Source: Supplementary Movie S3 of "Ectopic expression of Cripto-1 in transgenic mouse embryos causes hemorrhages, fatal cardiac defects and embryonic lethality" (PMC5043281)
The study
The authors made mice (RCLG) in which a CAG promoter drives red fluorescent protein until Cre recombinase removes it, after which human Cripto-1 and firefly luciferase are expressed instead. Crossing them to EIIa-Cre mice, which express Cre from the early embryo onwards, turns Cripto-1 on widely. They then study how these embryos and their hearts develop.

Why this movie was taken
It is one of a series comparing hearts removed from control and transgenic embryos at successive stages, filmed in vitro by time-lapse video microscopy (Nikon AZ-100; the supplement calls it DIC). This one is embryonic day 14.5. Two whole hearts lie side by side in one field: left, control (EIIa-Cre only); right, Cripto-1-expressing (RCLG/EIIa-Cre). No fluorescent marker or stain is described for the movie; colours appear to be those of the tissue itself. No scale bar, clock or frame interval is given, and many frames are duplicates.

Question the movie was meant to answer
What movement, if any, does each isolated heart show, and how do the two compare?

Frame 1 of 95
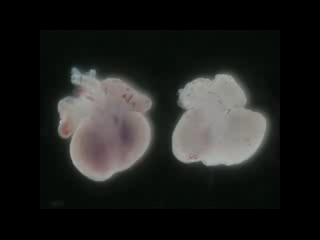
These are two whole embryonic day 14.5 hearts, each with a pair of atria above two ventricles; the control also keeps a stump of the great arteries. By this stage the mouse heart is normally four-chambered and nearly or fully septated. Pacemaker cells near the right atrium's venous inlet fire spontaneously, and current spreads through gap junctions across the atria, pauses at the atrioventricular junction, then activates the ventricles, where calcium release drives sarcomere shortening. Because this rhythm is myogenic, an excised heart can keep beating without nerves. Cripto-1, a Nodal co-receptor, normally acts in early cardiac specification and its expression falls as cardiac cells differentiate in culture [PMC10419258], so the experiment asks whether widespread, persistent expression leaves a heart able to generate, conduct and execute a beat.

The control ventricles still hold blood, whose haemoglobin darkens two separate cavities through the wall, and they taper toward one apex, with only a slight notch beside it. The Cripto-1 heart is pale, with only a faint shadow and scattered spots of blood, and its ventricles splay into a broad, blunt apical end with a shallow notch between them. That could reflect poor filling, abnormal chamber growth or thicker walls, but blood lost during dissection or a different orientation could contribute. One still frame cannot show whether either heart is beating.

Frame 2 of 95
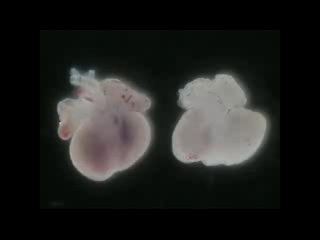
The control heart moves here, most likely as part of a spontaneous beat. Both atria and the arterial stump shift sideways, and the base drops toward the ventricles, most clearly at the small appendage beside the ventricle, while the blood-filled ventricular cavities and the apex stay almost in place. That uneven motion, beside a still Cripto-1 heart, argues against camera drift and for tissue deforming within the organ. Shortening myocardium would pull the unanchored base and vessels along with it. The appendage becomes very slightly longer as it drops, so it is more likely being pulled than squeezing itself. Two frames cannot separate atrial contraction from ventricular recoil, and the ventricular outline barely changes, so the phase of the beat remains open.

The Cripto-1 heart shows no detectable movement in either atria or ventricles. With no known frame interval, this could be a pause between beats as easily as failed pacemaking, conduction or contraction.

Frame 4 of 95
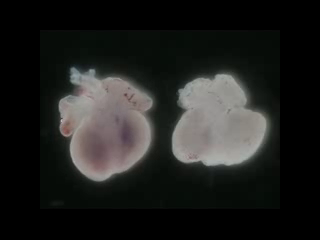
The control heart now appears to be recoiling after a contraction. Both atria, which had dropped toward the ventricles, rise away from them and swing back sideways. All of this comes late in the interval, while the apex shifts only slightly, sideways rather than downward. The free margin of the ventricle below the blood-flecked atrium, beside the notch between the ventricles, moves outward at the same time. A base rising off a nearly fixed apex and a ventricular margin moving out are what relaxing ventricles would show as calcium returns to the sarcoplasmic reticulum, cross-bridges detach and stretched elastic elements spring back. The blood shadow in that ventricle also changes from a narrow streak to a broader, rounder patch, consistent with its cavity reopening, although tilting could alter such a shadow.

The ventricle therefore relaxes together with the rise of the base, so the earlier movement fits ventricular shortening better than recoil. Nothing separates an atrial phase from a ventricular one.

The Cripto-1 heart remains still throughout, which still cannot distinguish a long pause from failed beating.

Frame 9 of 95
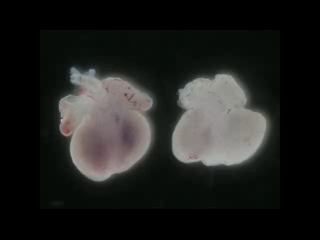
The control heart is mostly at rest, probably in the relaxed phase between beats. Its ventricular outline, apex, arterial stump and blood-flecked atrium hold nearly the same positions, and the ventricular blood shadow broadens only slightly. The recoil seen earlier has therefore largely finished. In resting myocardium, low cytosolic calcium leaves most cross-bridges detached while pacemaker cells slowly depolarise toward threshold.

The small atrial appendage is the slowest part to settle: it rises a little further from the ventricles, by roughly a tenth of the distance it travelled in the beat, with most of that early in the interval. Slowing movement in the same direction as the recoil fits stretched, viscous tissue easing back to its resting length better than a new atrial contraction, which would be expected to shorten the appendage. Its length does not change.

The Cripto-1 heart remains motionless. Since the control is also nearly still, this interval adds little evidence for a failed beat.

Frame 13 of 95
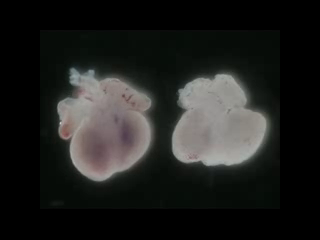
The control heart beats a second time, so its pacemaker cells are firing repeatedly. The first sign, midway through the interval, is small: the arterial stump edges toward the blood-flecked atrium, the small appendage dips, and the ventricular margin beside the notch starts to draw inward. Both atria then swing sideways and drop toward the ventricles while the apex stays nearly fixed, as expected if shortening myocardium draws the base toward it. Ventricle and base move together from the first visible sign, so no separate atrial contraction precedes them. One could still fall between the frames, and atrial-to-ventricular conduction is not shown.

By the end the base is still low and the stump has swung the other way, but the ventricular blood shadow is close to its resting width and only shifted slightly toward the septum. In the first beat it was clearly narrower. This beat is probably already past its peak, with the ventricular cavity reopening before the base rises.

The Cripto-1 heart has now stayed still through two control contractions. Any rhythm it has must be slower, or too weak to see. Failed pacemaking, conduction or contraction all remain possible.

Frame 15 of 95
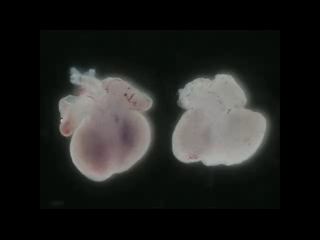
The control heart recoils almost completely from its second contraction. The base springs back in one step: the small appendage rises most, recovering about four fifths of its drop, the blood-flecked atrium swings back outward, and the arterial stump returns nearly to its resting place. The apex hardly shifts. As cytosolic calcium falls and cross-bridges detach, the shortened myocardium stops pulling on the base and stretched tissue springs back.

The blood shadow in the ventricle below the flecked atrium keeps the same width. It was already near its resting width while the base was still low, so the cavity probably reopened before this step, and the base recoil followed. The atria hang freely from the ventricles, so inertia or tissue viscosity could delay them; a wave of relaxation running from apex toward base is another possibility. The appendage also returns to its resting length after being slightly stretched, so it is being carried and pulled by neighbouring tissue rather than contracting itself.

The Cripto-1 heart still shows no movement, so the control's repeated cycle has no visible counterpart there.

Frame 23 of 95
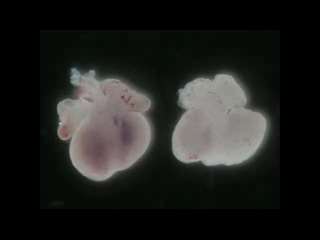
The control heart contracts a third time after a long rest, so its pacemaker cells are probably firing regularly. It only eases through the last of its recoil for most of the interval, then moves abruptly at the end: both atria drop toward the ventricles, with the small appendage swinging outward and the blood-flecked atrium inward, while the apex barely moves. The arterial stump drops too but hardly moves sideways, so the base is deforming rather than the whole heart sliding.

The ventricles themselves visibly shorten. The margin of the ventricle below the flecked atrium, beside the notch, draws inward, and its blood shadow narrows by about a sixth and lengthens toward the base, as expected of a squeezed cavity, though tilting could contribute. A dark streak appears near the arterial root; displaced blood or folding tissue could explain it. The appendage is stretched slightly rather than shortened, so no atrial squeeze is seen and atrial-first activation remains unproven.

The Cripto-1 heart shows no atrial or ventricular movement across this third cycle, making an ordinary pause at the control's rhythm unlikely, though not explaining the cause.

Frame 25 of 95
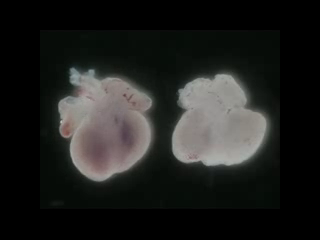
The control heart relaxes from its third contraction, though not evenly. The ventricle recovers first: the margin beside the notch returns almost to its resting position, and the blood shadow below the flecked atrium loses its narrow extension toward the base and becomes broader, consistent with its cavity reopening. The base is still on its way back. The small appendage has regained a little over half of its drop and the blood-flecked atrium about three quarters, moving outward as it rises. The apex shifts slightly sideways but not downward, so the distance from base to apex grows because the base rises, as expected when calcium is pumped back into the sarcoplasmic reticulum and stretched tissue recoils.

The arterial stump swings away from the flecked atrium as it lifts, the same late swing seen in the second beat. The dark streak near the arterial root thins and fades. Its appearance with shortening and fading with recoil link it to the beat, probably as a fold or a little displaced blood, but do not demonstrate ejection into the vessels.

The Cripto-1 heart stays still, so neither phase of this beat has a visible counterpart there.

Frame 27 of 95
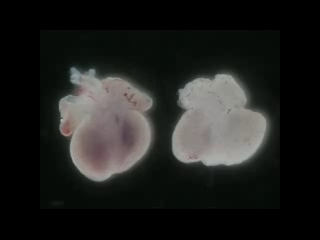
The control heart nearly finishes its recoil from the third contraction. The base keeps moving the way it did in the previous interval, over a smaller but still substantial distance: the small appendage rises through about another third of its total drop and edges inward, and the blood-flecked atrium rises slightly and shifts outward. The arterial stump swings back toward its resting place, while the apex and ventricular outline hold theirs. Recoil spread over two steps, the larger one first, is what relaxing myocardium would show as the last cross-bridges detach and stretched tissue returns to its resting length, though with no known frame interval the speeds are only relative.

The ventricular blood shadow below the flecked atrium broadens only a little, and it is still narrower than before this beat, so cavity reopening is not quite complete. The streak near the arterial root fades a little more, supporting its link to the beat. The appendage loses the slight stretch it had during the contraction, so it was probably pulled by the base rather than contracting itself.

The Cripto-1 heart remains still.

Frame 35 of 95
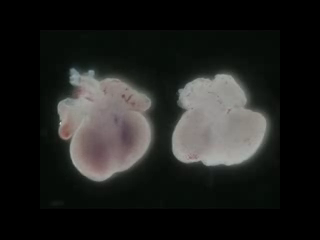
The control heart rests and then contracts a fourth time. This return to activity after another quiet interval strengthens the case for a repeating pacemaker rhythm, with beats starting roughly every ten to twelve frames, although real beat rate is unknown. The base only settles at first. Just before the end, the arterial stump edges toward the blood-flecked atrium, the small appendage dips and the ventricular margin beside the notch begins to draw inward, as at the start of the second beat. Then both atria drop abruptly toward the ventricles, the small appendage swinging outward and the flecked atrium inward, while the apex stays fixed.

The flecks of blood keep their spacing and the appendage lengthens slightly, so the atria are probably being pulled by ventricular muscle more than squeezing themselves. The streak near the arterial root darkens again. The ventricular shadow below the flecked atrium is only slightly narrower and the stump has already swung away, so the last frame probably catches this beat after its peak. Ventricle and base again start together, so atrial-to-ventricular conduction remains unproven.

The Cripto-1 heart stays motionless through this fourth contraction, in both atria and ventricles.

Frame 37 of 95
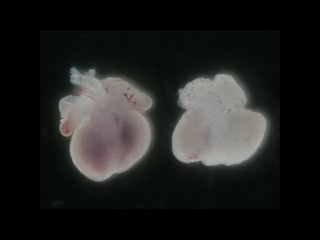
The control heart relaxes from its fourth contraction, and the ventricular muscle releases its pull on the base. Both atria rise away from the ventricles and swing toward the Cripto-1 heart. The small appendage lifts most and the arterial stump follows by less, while the apex and ventricular outline stay in place. Restored length between base and apex fits calcium uptake, cross-bridge detachment and elastic recoil. The shared sideways swing and unequal lift suggest that the base also tilts or untwists as the wall relaxes.

The streak near the arterial root thins and fades again, repeating its link to the beat. The ventricular blood shadow below the flecked atrium barely widens, so base movement shows relaxation here more clearly than cavity refilling does. The blood flecks keep nearly the same spacing, so that atrium is probably carried by neighbouring tissue rather than expanding much itself.

The Cripto-1 heart remains still, with no visible counterpart to this recoil.

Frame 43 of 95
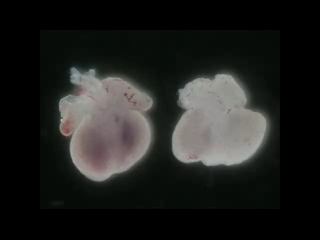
The control heart finishes its fourth recoil and settles into rest. The small appendage and the blood-flecked atrium creep a little further from the ventricles, and the flecked atrium edges outward. The ventricular outline and apex hold still, but the blood shadow in the ventricle below the flecked atrium broadens by a small amount, so its cavity probably goes on reopening after the base has stopped moving quickly. This repeats the small late settling after the third beat. It probably reflects the last cross-bridges detaching and viscous, stretched tissue easing back to its resting length, rather than any new activation.

The streak near the arterial root fades slightly further, in step with this relaxation. The appendage does not shorten, so nothing here points to an atrial contraction ahead of the next beat. During such a rest, pacemaker cells would be slowly depolarising toward threshold, which these images cannot show.

The Cripto-1 heart remains motionless, but with the control nearly still too, this interval adds little to the comparison.

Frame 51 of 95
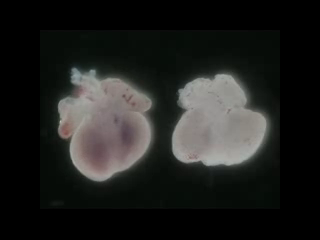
The control heart starts a fifth contraction, so its pacemaker cells keep triggering beats, but this rest was longer. It holds its resting position well past the expected time, then both atria drop toward the ventricles. The small appendage falls most and swings outward, while the blood-flecked atrium moves inward and the apex stays fixed. About eighteen frames separate the starts of the fourth and fifth beats, so the earlier ten-to-twelve-frame estimate does not hold throughout. The pacemaker may be slowing or irregular, as cooling or low oxygen could cause in an excised heart, but duplicated frames could distort the interval.

The base has covered only a little over half the distance it reached in the third beat, and the arterial stump leans toward the flecked atrium, as it did at the first sign of the second and fourth beats. The heart is therefore probably caught while still shortening. The ventricular margin beside the notch is drawn inward and the streak near the arterial root darkens. Flecks nearest the stump fade, more likely from blur during fast motion than from blood moving, since they stayed visible in the second, third and fourth beats.

The Cripto-1 heart shows no movement in its atria or ventricles across this fifth contraction.

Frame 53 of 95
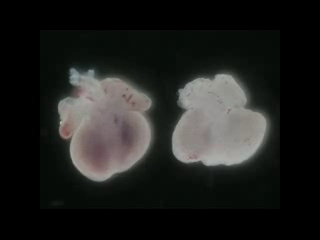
The control heart passes through the middle of its fifth contraction, and its ventricle probably begins to relax before its base does. The small appendage sits slightly lower than before with its tip moving inward, and the blood-flecked atrium keeps nearly its lowered position. The ventricular margin beside the notch, however, has moved part of the way back outward. The blood shadow in the ventricle below the flecked atrium hardly changes width, so there is no sign of further squeezing.

The arterial stump moves most, swinging from a lean toward the flecked atrium to a lean away from it. It held that second position late in the second and fourth beats, so the swing marks the later part of the beat. A freely hanging vessel may lag behind the base, or the ventricular outlet may untwist as the wall lets go. The earlier frame caught this beat while the base was still dropping and this one catches it on the way out, so the low base is no evidence of an unusually long contraction. The peak itself probably fell between the two. No ejection is visible.

The Cripto-1 heart remains still.

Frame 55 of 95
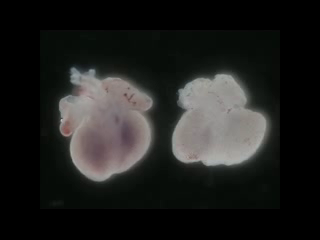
The control heart now relaxes from its fifth contraction, returning close to rest in one step as it did after the second and fourth. The small appendage rises most, both atria and the arterial stump swing toward the Cripto-1 heart, and the apex barely shifts. Falling calcium and cross-bridge detachment would free the stretched tissue in this way. The base stays low until the last moment only because the image in between repeats the previous one, so nothing suggests that this beat was held longer than the others.

The blood shadow in the ventricle below the flecked atrium becomes very slightly broader, consistent with its cavity reopening, and the streak near the arterial root thins again. Flecks nearest the stump become clear again as the tissue slows, which fits motion blur and rules out blood lost from that atrium. The appendage's blood also looks sharper, but that change comes when the compressed image is refreshed across both hearts and before any tissue moves, so it says nothing about atrial contraction.

The Cripto-1 heart remains motionless through this recoil.

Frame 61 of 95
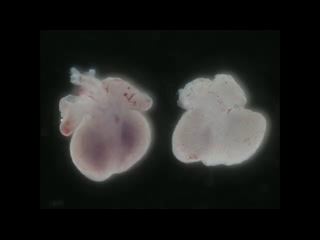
The control heart completes its fifth recoil and settles into rest, as it did after the third and fourth beats. The small appendage creeps slightly further from the ventricles and the gap beneath the flecked atrium opens a little, while the apex, ventricular outline and arterial stump hold their places. This small late movement probably reflects the last cross-bridges detaching and viscous tissue easing back to its resting length. The ventricular blood shadows hardly change, so no further filling is evident, and little would be expected in an excised heart with no venous return.

The appendage keeps its length as it rises, so no atrial contraction is visible during this rest. It ends within a hair of the position it reached after the second and fourth beats, which suggests that each relaxation returns the base to nearly the same resting length.

The Cripto-1 heart remains motionless, but with the control nearly at rest, this adds little to the comparison.

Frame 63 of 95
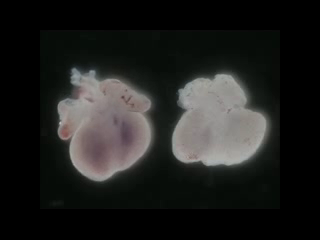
The control heart contracts a sixth time, so its pacemaker cells are still triggering coordinated shortening. Both atria drop toward the ventricles: the small appendage falls most and swings outward, while the blood-flecked atrium moves inward and presses closer to the ventricle beneath it. The apex stays nearly fixed, as expected if calcium-activated ventricular muscle draws the base toward it. The ventricle itself shortens visibly, its margin beside the notch drawing inward. The base moves about as far as in the third beat, so contraction has not weakened. This beat starts about twelve frames after the fifth, so the longer rest before that one has not become progressive slowing, although duplicated frames limit that reading.

The blood shadow below the flecked atrium narrows by about an eighth and extends toward the base, more clearly than in the last two beats, consistent with a squeezed cavity, though tilting could contribute. The streak near the arterial root darkens again. The main atrial flecks largely keep their spacing, the appendage is stretched rather than shortened, and no separate atrial squeeze is visible beforehand, so atrial-to-ventricular conduction remains unproven.

The Cripto-1 heart stays motionless through this sixth contraction.

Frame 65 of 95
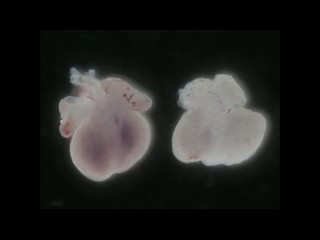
The control heart relaxes from its sixth contraction, and its base springs away from the apex. The small appendage rises most, regaining about three fifths of its drop, and swings inward, while the blood-flecked atrium lifts and moves outward, reopening the cleft above its ventricle. The apex stays almost fixed, so the heart lengthens as its base rises, as expected when calcium returns to the sarcoplasmic reticulum and cross-bridges let go. This partial first step closely repeats the third beat, so relaxation has not visibly slowed.

The ventricle is again ahead of the base. Its margin beside the notch is already nearly back to rest, and the blood shadow below the flecked atrium loses its narrow extension toward the base and becomes slightly broader, consistent with its cavity reopening. The streak near the arterial root thins again. The arterial stump, which had leaned toward the flecked atrium, swings away from it while the base recoils. The same swing accompanied the later part of earlier beats, so it belongs to relaxation and is probably a free vessel following the moving base.

The Cripto-1 heart remains motionless.

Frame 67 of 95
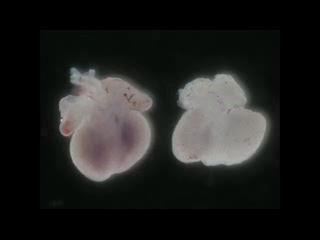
The control heart is finishing its recoil from the sixth contraction, again in a second, smaller step as after the third. The small appendage lifts further from the ventricles, by about a quarter of its drop, while the blood-flecked atrium rises only slightly and moves outward. The apex and ventricular outline stay in place. As the remaining calcium is cleared and the last cross-bridges detach, viscous, stretched tissue would ease the base back to its resting length. The repeat of a large early release and a smaller late one suggests that relaxation remains mechanically intact in this excised heart.

The ventricular blood shadow below the flecked atrium broadens slightly but is still narrower than before the contraction, so the cavity has not yet reopened fully even though the base is nearly back. The same lag followed the third beat. Blood moving back slowly into the cavity, or wall that is still easing, could explain it. The appendage regains its resting length as it lifts, with no sign of a new atrial squeeze.

The Cripto-1 heart remains still, with no late settling of its own.

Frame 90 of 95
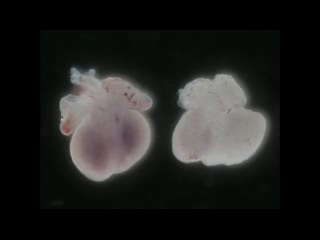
The control heart eases through the last of its sixth recoil and then rests for longer than after any earlier beat. It is not perfectly still. The small appendage keeps creeping away from the ventricles, by roughly a fifth of its travel in a beat, the blood-flecked atrium rises a little, and the ventricular blood shadow slowly broadens by about a tenth, while the apex and outline hold. The base ends slightly higher than in any shorter rest. Such slow lengthening probably comes from viscous tissue easing out or fading resting tone, and a longer rest simply lets it go further.

Earlier beats came roughly ten to eighteen frames apart, so a seventh was due within this stretch, yet none is visible. The pacemaker cells may be depolarising more slowly or pausing, as cooling, low oxygen or energy depletion can cause in an excised heart. A block between pacemaker and ventricle would look the same. Each earlier beat spanned at least two distinct images, so a similar one is unlikely to have been missed, but uneven frame timing could stretch the pause.

The Cripto-1 heart also remains still. With the control quiet, this adds little. The comparison rests on six control contractions without a visible Cripto-1 counterpart, and the cause is unresolved.

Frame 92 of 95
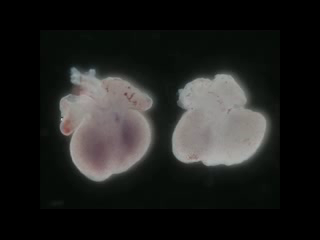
The control heart remains in its long rest, and no seventh contraction begins. Its atria, arterial stump and ventricular margin keep their relaxed positions or creep very slightly further from the apex, which is the opposite of the drop that opened every earlier beat. In the second and fourth beats, even the first sign of contraction showed the appendage dipping and the ventricular margin drawing inward, and neither happens here. The blood shadow below the flecked atrium looks a little different and the streak near the arterial root changes slightly, but the compressed image is refreshed across both hearts and the empty background at this moment, so these changes carry no biological meaning.

The pacemaker cells are therefore either still below threshold or firing without driving the ventricles. A slow or paused pacemaker and blocked conduction would look alike, since no atrial contraction has been visible at any point.

The Cripto-1 heart shows no movement.

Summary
An embryonic heart is myogenic: pacemaker cells fire, current spreads through gap junctions, and calcium release shortens the muscle. The control heart behaved this way, contracting six times, near frames 1-3, 11-13, 23, 33-35, 51-53 and 63. In each contraction the atria dropped toward the ventricles, the appendage by up to about 4% of the heart's length, while the apex stayed almost fixed. At the fullest contractions the margin of the ventricle below the flecked atrium drew inward and its blood shadow narrowed by about an eighth to a sixth. The ventricle tended to recover before the base, and recoil was complete or nearly so by about frames 4, 15, 27, 37, 55 and 67, followed by slow settling, as expected when calcium is cleared and cross-bridges detach. The movie opens during the first contraction. Starts came roughly ten to twelve frames apart, except about eighteen before the fifth, then no beat was visible from 67 to the end at 95. Frames sample each beat only once or twice, so apparent differences in its duration mean little. The Cripto-1 heart never visibly moved. Real rates are unknown because the frame interval is missing and frames are duplicated.

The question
The control heart beats spontaneously and repeatedly, whereas the Cripto-1 heart shows no visible contraction of atria or ventricles. Whole-chamber movement one-twentieth as large as the control's atrial drop should have been detectable. The movie answers this clearly for visible movement, but only partly for function. The best evidence is the contraction and recoil at frames 23-27, 33-37 and 63-67, when the control heart deforms beside a still Cripto-1 heart. Frames 67-95 add little, because both are quiet. The paper's companion movies at embryonic days 12.5, 13.5 and 15.5 show the same contrast, one pair of hearts each, so it is not peculiar to this pair. The movie cannot tell whether pacemaking, conduction, calcium release or sarcomere function fails, nor exclude very weak or rare beats, or damage during isolation. One heart per genotype cannot by itself attribute the difference to Cripto-1.

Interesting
First, the Cripto-1 heart is pale, with broad, blunt ventricles and a notch between them, whereas the control tapers toward one apex with only a slight notch. This could mean abnormal chamber growth or septation, delayed development, or poor filling. The shape difference is clear here, but the Cripto-1 heart in the day 15.5 movie tapers to one apex, so orientation or variation between hearts may contribute. Serial sections of several littermates, fixed before dissection, would test it.

Second, the control heart pauses after its sixth beat. Its pacemaker may be slowing, or conduction may be blocked, in an excised heart. I am moderately sure the pause is real, given the duplicated frames; the day 12.5 control also falls quiet late in its movie. Optical mapping of voltage and calcium at controlled temperature and oxygen would separate these, and pacing the Cripto-1 heart would show whether its muscle can still respond.

Third, relaxation has a fast and a slow part. After each quick recoil the base keeps creeping away from the apex, and in the final pause the ventricular blood shadow also broadens by about a tenth. After rests of similar length the base returns to nearly the same place, so this is slow relaxation that each beat resets, not steady drift. Viscous tissue or slowly fading muscle tone could cause it; which one is a guess. Tracking tissue landmarks with and without a myosin inhibitor would test it.

